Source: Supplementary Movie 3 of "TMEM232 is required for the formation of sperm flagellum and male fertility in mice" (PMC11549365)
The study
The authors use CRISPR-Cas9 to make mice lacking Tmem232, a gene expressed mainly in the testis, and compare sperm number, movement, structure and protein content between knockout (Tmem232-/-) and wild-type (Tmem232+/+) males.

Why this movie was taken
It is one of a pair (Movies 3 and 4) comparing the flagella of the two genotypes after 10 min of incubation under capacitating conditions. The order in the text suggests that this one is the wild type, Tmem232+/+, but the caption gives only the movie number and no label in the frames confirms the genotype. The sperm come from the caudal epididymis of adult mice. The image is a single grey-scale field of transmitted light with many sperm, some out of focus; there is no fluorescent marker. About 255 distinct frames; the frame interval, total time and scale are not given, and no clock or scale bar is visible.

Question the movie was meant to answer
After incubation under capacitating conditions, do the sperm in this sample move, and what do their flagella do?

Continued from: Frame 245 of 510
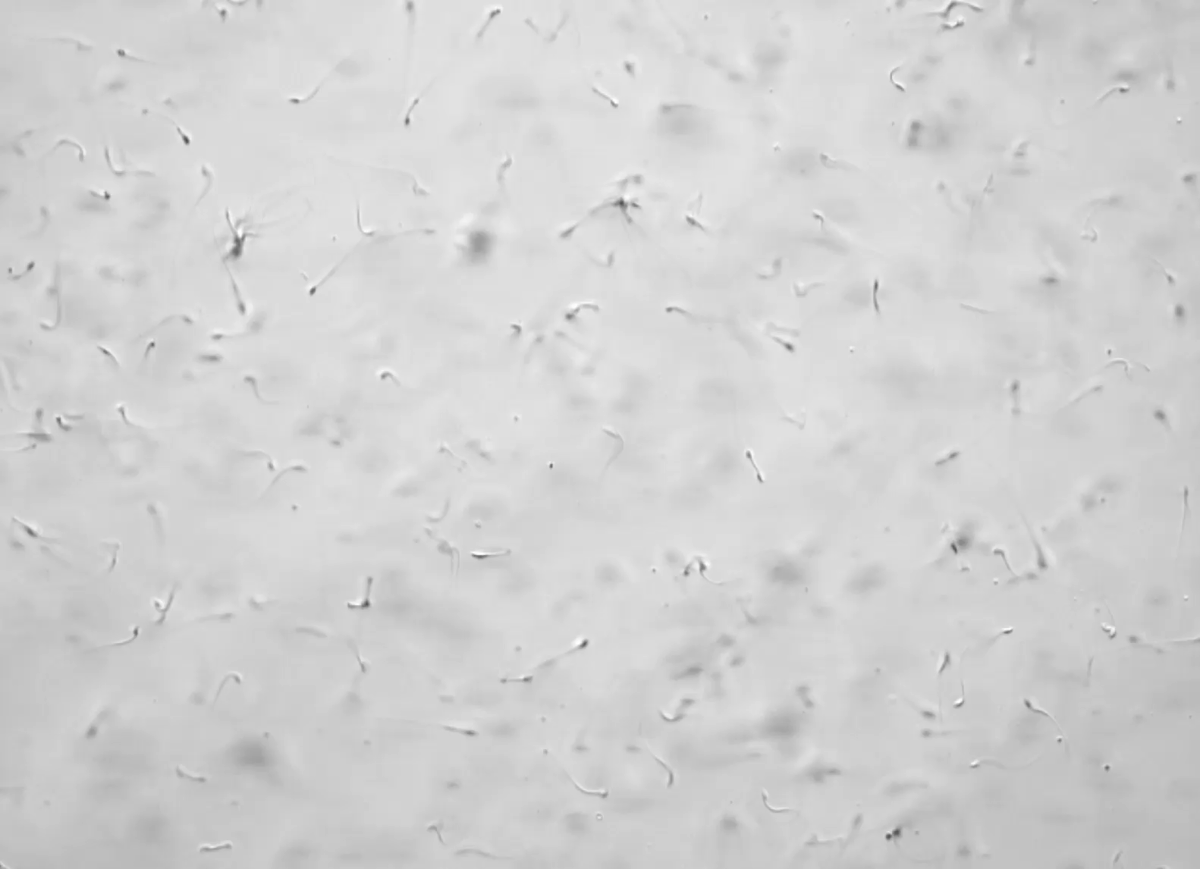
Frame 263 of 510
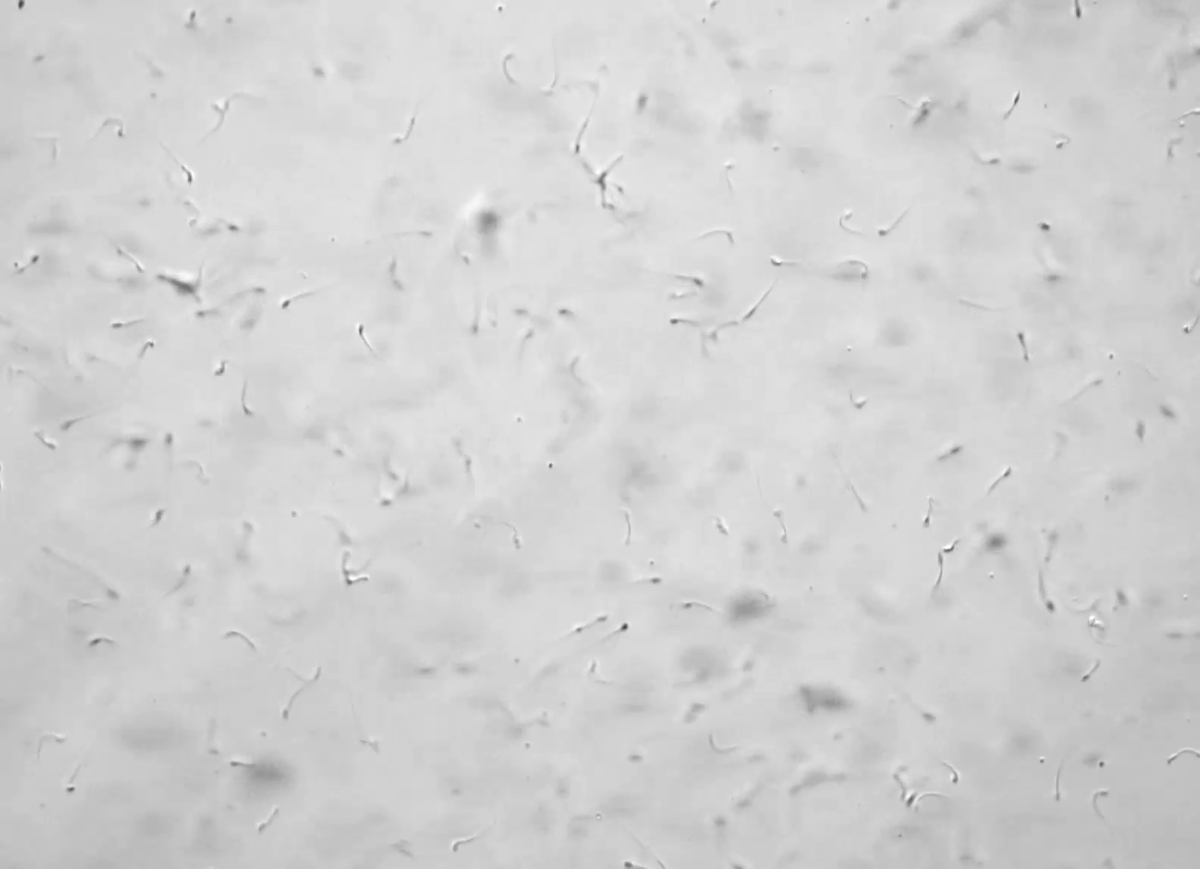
The sperm keep swimming, and one slow cell right of centre shows a beat doing useful work. It creeps about two of its own visible lengths while its midsection bends and straightens and its tilt swings back and forth, so dynein-driven bending is turned into net progress, although rolling may add to the swing. Its slowness makes it untypical: most free neighbours still change places between views, and hyperactivation remains undecided.

The groups are still self-driven in all likelihood. Two neighbouring blurs in the lower right move in opposite directions, while a short oblique sperm and a faint flagellum nearby scarcely move, so one shared current cannot carry both. A sperm comes to project from one blur on the side toward which it is moving, head outward and flagellum running back into it, supporting its identity as a sperm group with this cell perhaps pulling; a passing cell could also be crossing it. The right-hand cluster loses its crisp arms and softens, probably by turning out of focus. The upper-left group continues leftward with its arms bunched into a dark leading end and thin flagella trailing, and the upper central one spreads into branches.

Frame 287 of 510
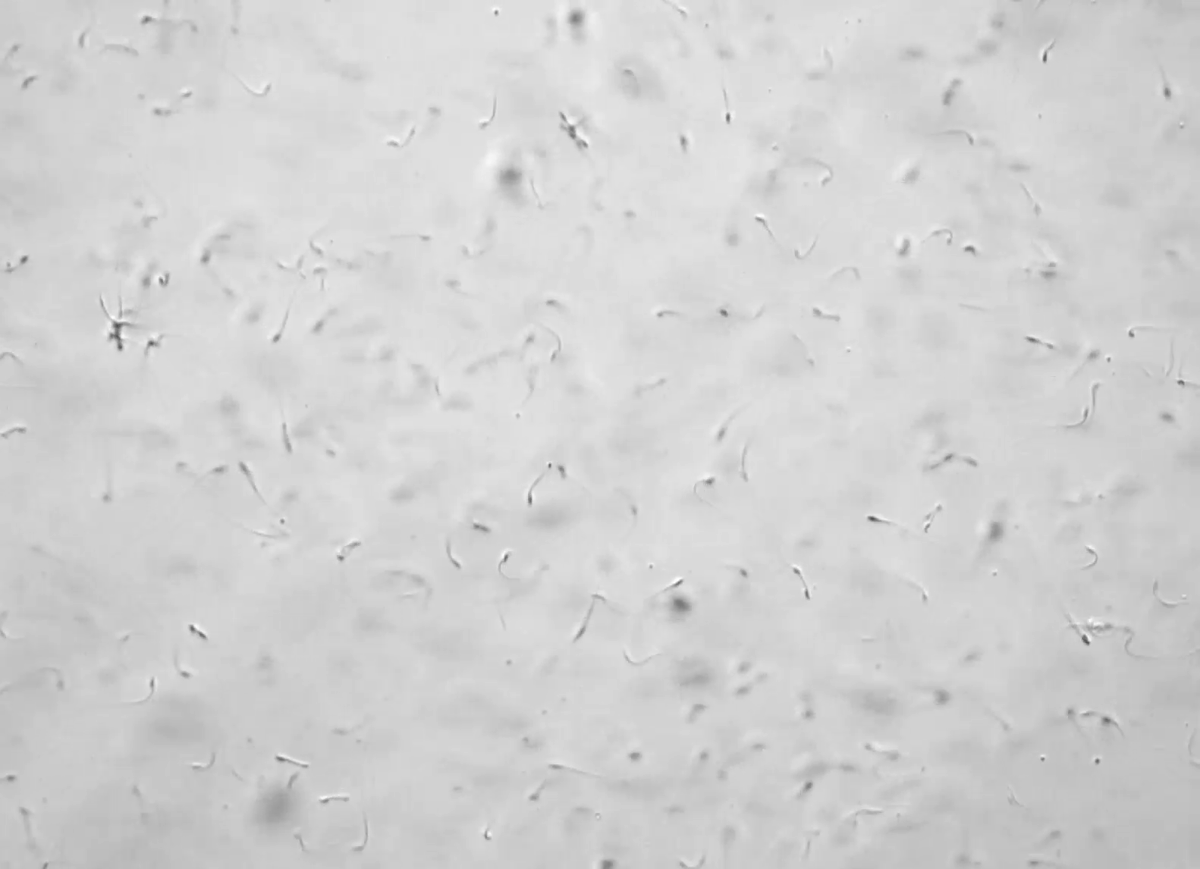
The swimming sperm again separate after a brief encounter, supporting the view that most contacts are crossings rather than lasting attachment. Just right of centre, several cells draw together with hooked tails, overlap, then leave in different directions, but one stays almost in place while others pass over it; it is probably attached or weakly motile. Below them, two slow cells show different outcomes of bending: one gains about one visible length as its curvature changes and partly relaxes, whereas another turns substantially and progresses less. Uneven bending or rolling could cause that turn.

The upper-left group first leads with its arms packed into one dark bundle and flagella trailing, then turns, opens and becomes a star of projecting arms, showing that its members remain joined while their arrangement changes. The upper central group climbs and becomes more compact. Below centre, a dark blur moves more than a sperm length while its neighbour hardly shifts, again arguing against a common current. Motility persists; hyperactivation remains unresolved.

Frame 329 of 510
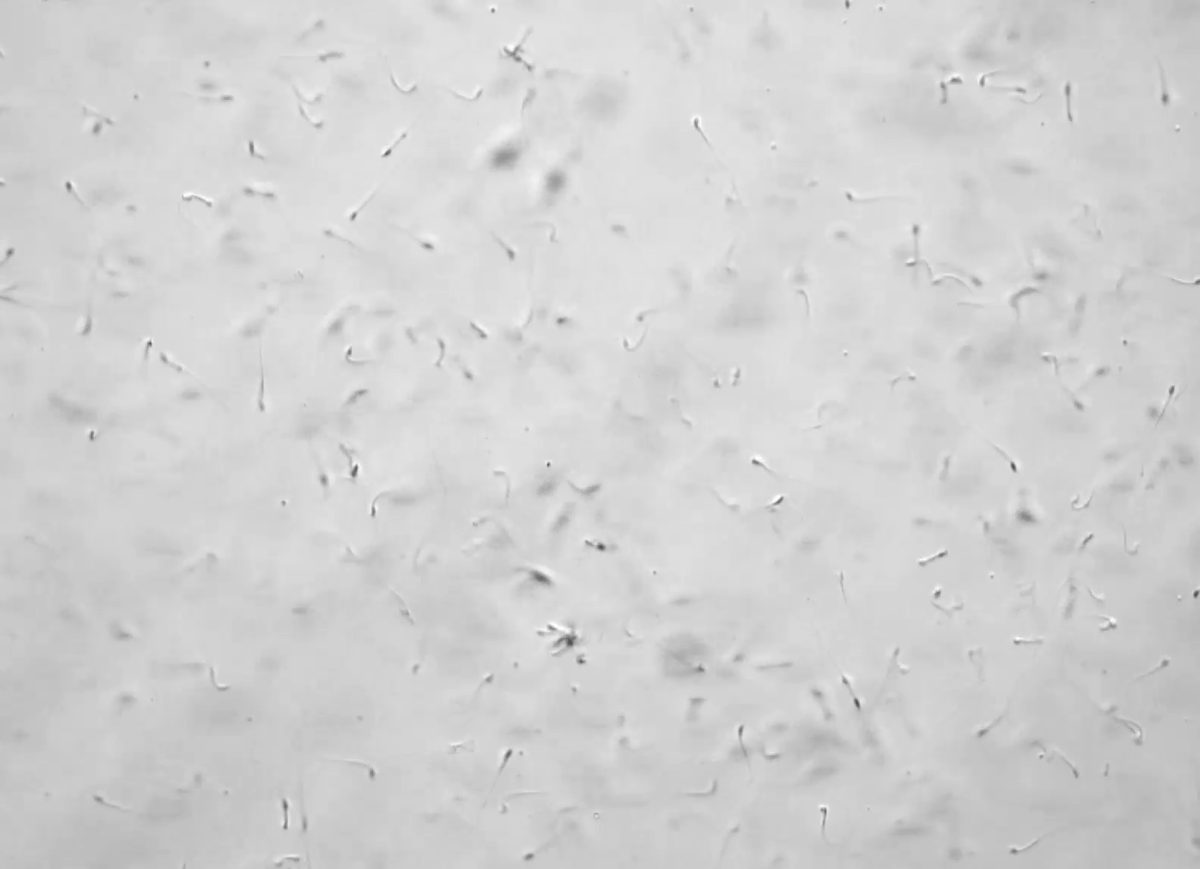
The groups now give clearer evidence of their own propulsion. Below centre, the dark blur that was moving earlier travels about two visible sperm lengths sideways and sharpens into a fan, then a star, of projecting arms, so this one is a sperm group rising or turning into focus. Near the top, the compact group climbs while a dark blur descends past it and another beside them scarcely shifts. Opposite motion at such close range is best explained by each group's own unbalanced beating, although they may be at different depths. The upper-left group carries on until it leaves the field.

One slower sperm right of centre can be followed through a series of whole beats. It advances head first toward the upper left by more than two visible lengths while its flagellum bends to one side, straightens, bends to the other and straightens again, about six times, or once every seven frames or so. The two bends look similarly deep, so this cell is swimming progressively rather than with an obviously one-sided, hyperactivated beat. Many mouse sperm roll in step with the beat, which lets an asymmetric wave give a straight path (PMC4354980), so some of the alternation may be rolling. Most other free sperm again change places.

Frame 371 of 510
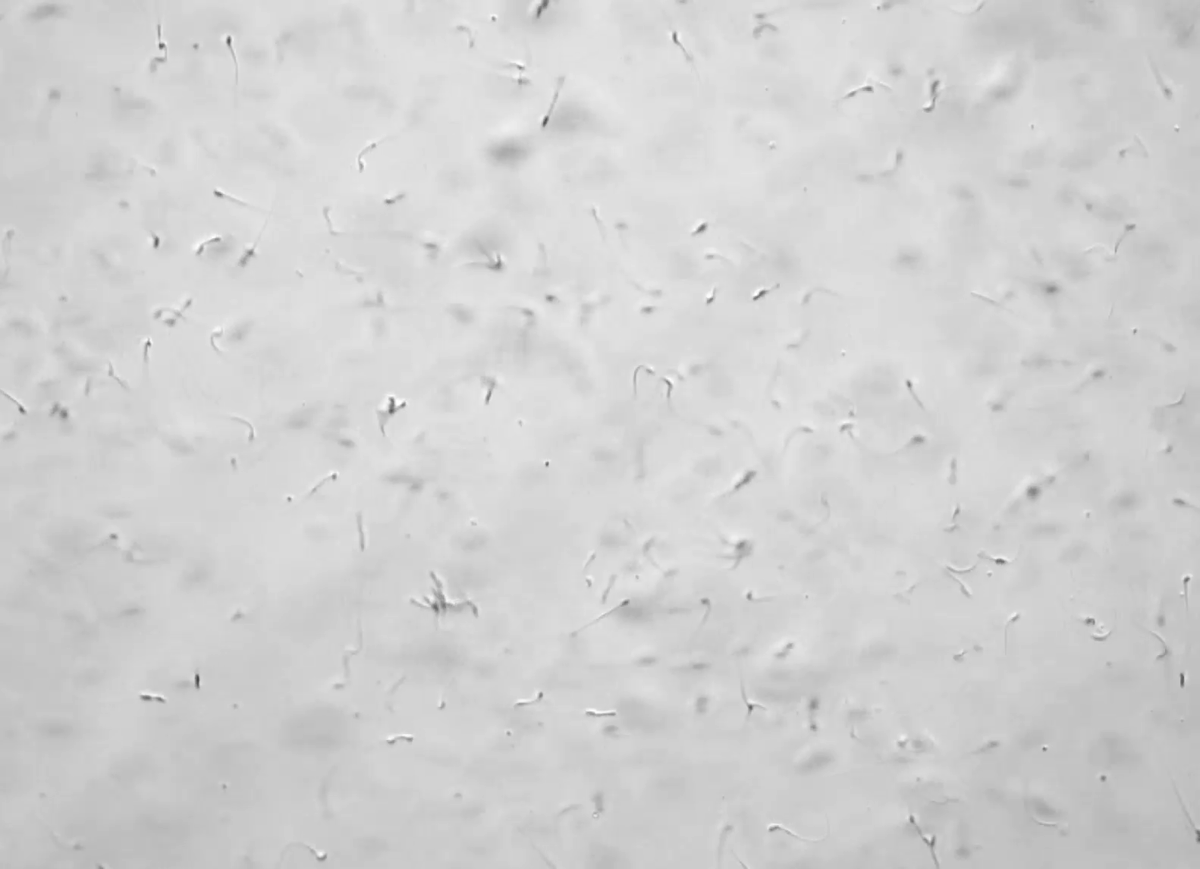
The sperm groups show the clearest sign yet that each drives itself. Two groups that began about one sperm length apart below centre move in opposite directions at a fairly steady pace. The star goes left by about two visible sperm lengths, folding compactly and then opening into a row of projecting arms. Its neighbour goes right by about three and resolves into a cluster with trailing flagella. A fixed speck just above them shows that the field has not shifted. The likeliest cause is that members' beating is unequal within each group, leaving a net push in a different direction; a local current swirling around them is a weaker alternative.

The right-hand group hardly travels although its projecting arms change arrangement, as expected if its members' thrusts largely cancel. One upper blur also stays almost still, so not all are propelled.

Free sperm again change places almost everywhere, so motility is sustained. One slow swimmer low in the left half advances about three visible lengths toward mid-field while its front part swings between two tilts about every twelve frames, a slower rhythm than that of the cell followed before. Its beat is regular and productive, but hyperactivation remains unresolved for the population.

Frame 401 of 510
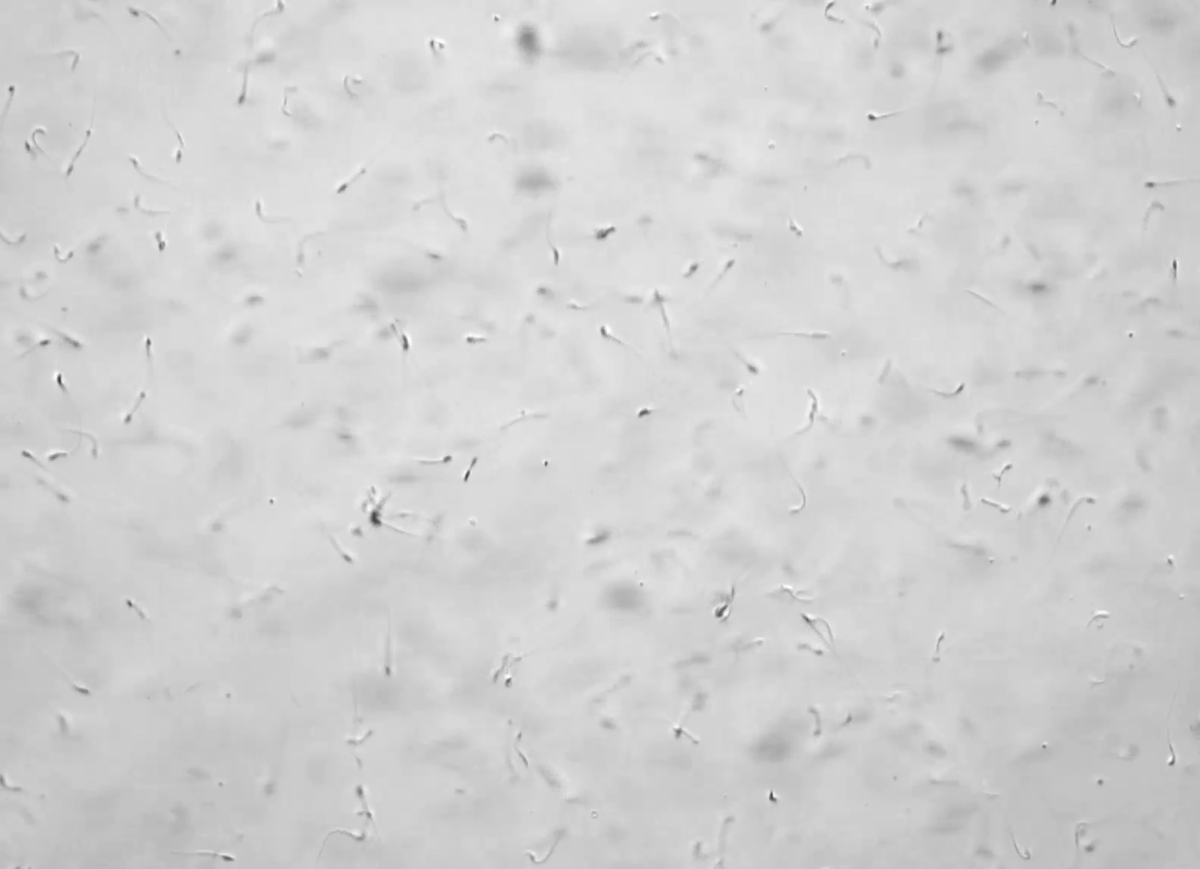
The groups keep steering themselves, and the star below centre now shows how it may gain net thrust. It travels toward the upper left by nearly two visible sperm lengths with a fan of stout rods leading, each about as long as a sperm's head and midpiece. Their rear ends converge on a hub, and thin flagella trail from it. The members therefore seem to be joined behind their heads, around the rear of the midpiece, rather than head to head. Because they point roughly the same way, their pushes would add instead of cancelling. This differs from deer mouse sperm, which adhere at or near the hook of the head (PMC4123693).

The neighbouring group stops going right, curves downward and then heads back left while compacting. Its net thrust has probably rotated as members changed orientation. The blur between these two groups and a nearby speck scarcely move, which weakens the idea of a swirling current, although the blur lies at another depth. A smaller unit, perhaps two or three sperm, climbs steadily by more than one visible length, its arms opening and closing like a V.

Free sperm still change places almost everywhere, so motility persists; hyperactivation remains unresolved.

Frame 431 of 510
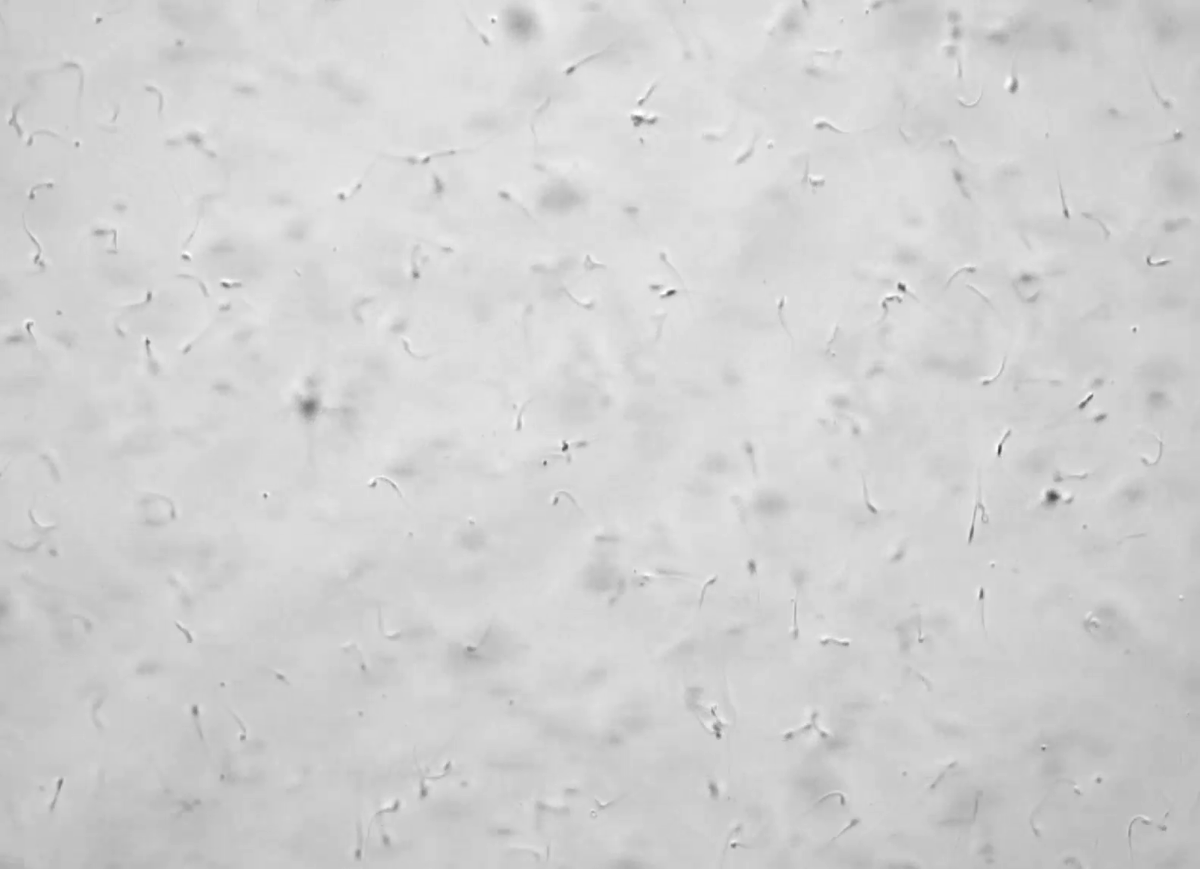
The sperm groups still propel themselves, and one now shows clearly how shared alignment gives a group its direction. The group that had turned back left swings downward: a compact dark front gathers at the leading end, with at least three or four flagella trailing almost parallel behind, and it advances by about two visible sperm lengths. This supports the idea that aligned members add their thrust, though what holds them together cannot be seen. The star group continues up and left at a steady pace, first drawn out with flagella behind, then blurring into a rounder form as it probably turns or leaves the focal plane. The compact right-hand group only wanders around its place, as if its pushes cancel.

Slow single cells show what one flagellum does. One below centre tilts its front part up, down and up again within about ten frames as it moves right. Another, close to the left edge, seems to bend repeatedly to the same side as it advances. Some beats here thus look two-sided and others one-sided, but rolling can alter the apparent side. Most free sperm again change places, so motility persists; hyperactivation remains unresolved.

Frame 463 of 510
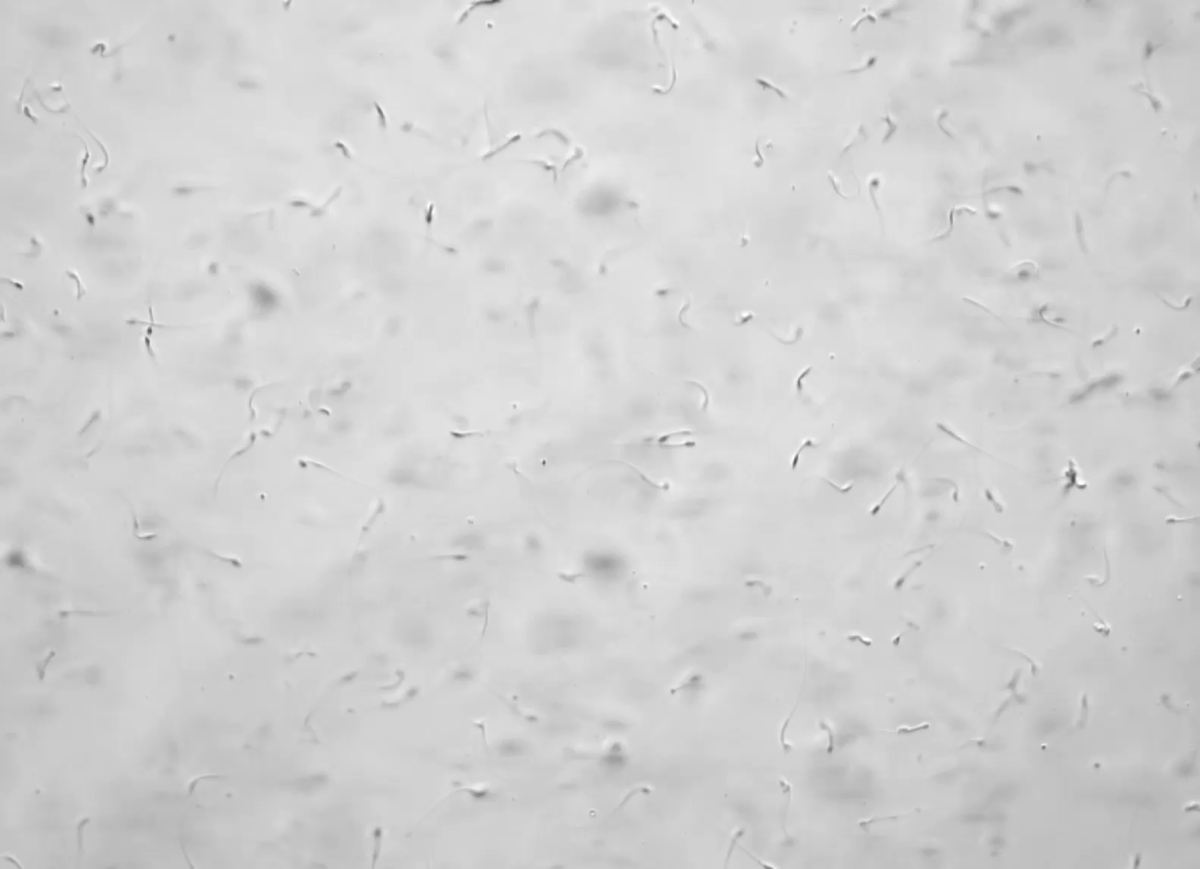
The sperm groups keep beating, and the contrast between travelling and going nowhere persists. The left-hand star continues up and left by about two visible sperm lengths, close to its earlier heading, while it flattens, lengthens and finally rounds into a blur. Its net thrust therefore survives while it turns or leaves the focal plane. The compact right-hand group makes only a short, curved excursion, opening its arms into a cross and drawing them in again, as expected if its members' pushes change direction and largely cancel. The central lower blur stays in place, the upper one creeps right by less than a sperm length, and nearby specks are fixed, so again no common current fits.

One slow cell below centre now gives a clean record of the beat. As it moves right by more than two visible lengths, its front part arches one way and then the other, completing a cycle about every ten frames, so its axoneme is reversing its bends regularly. A second slow cell left of centre creeps left about one visible length as its tail hooks and straightens. Most free cells change places again, so motility shows no visible decline; hyperactivation remains unresolved.

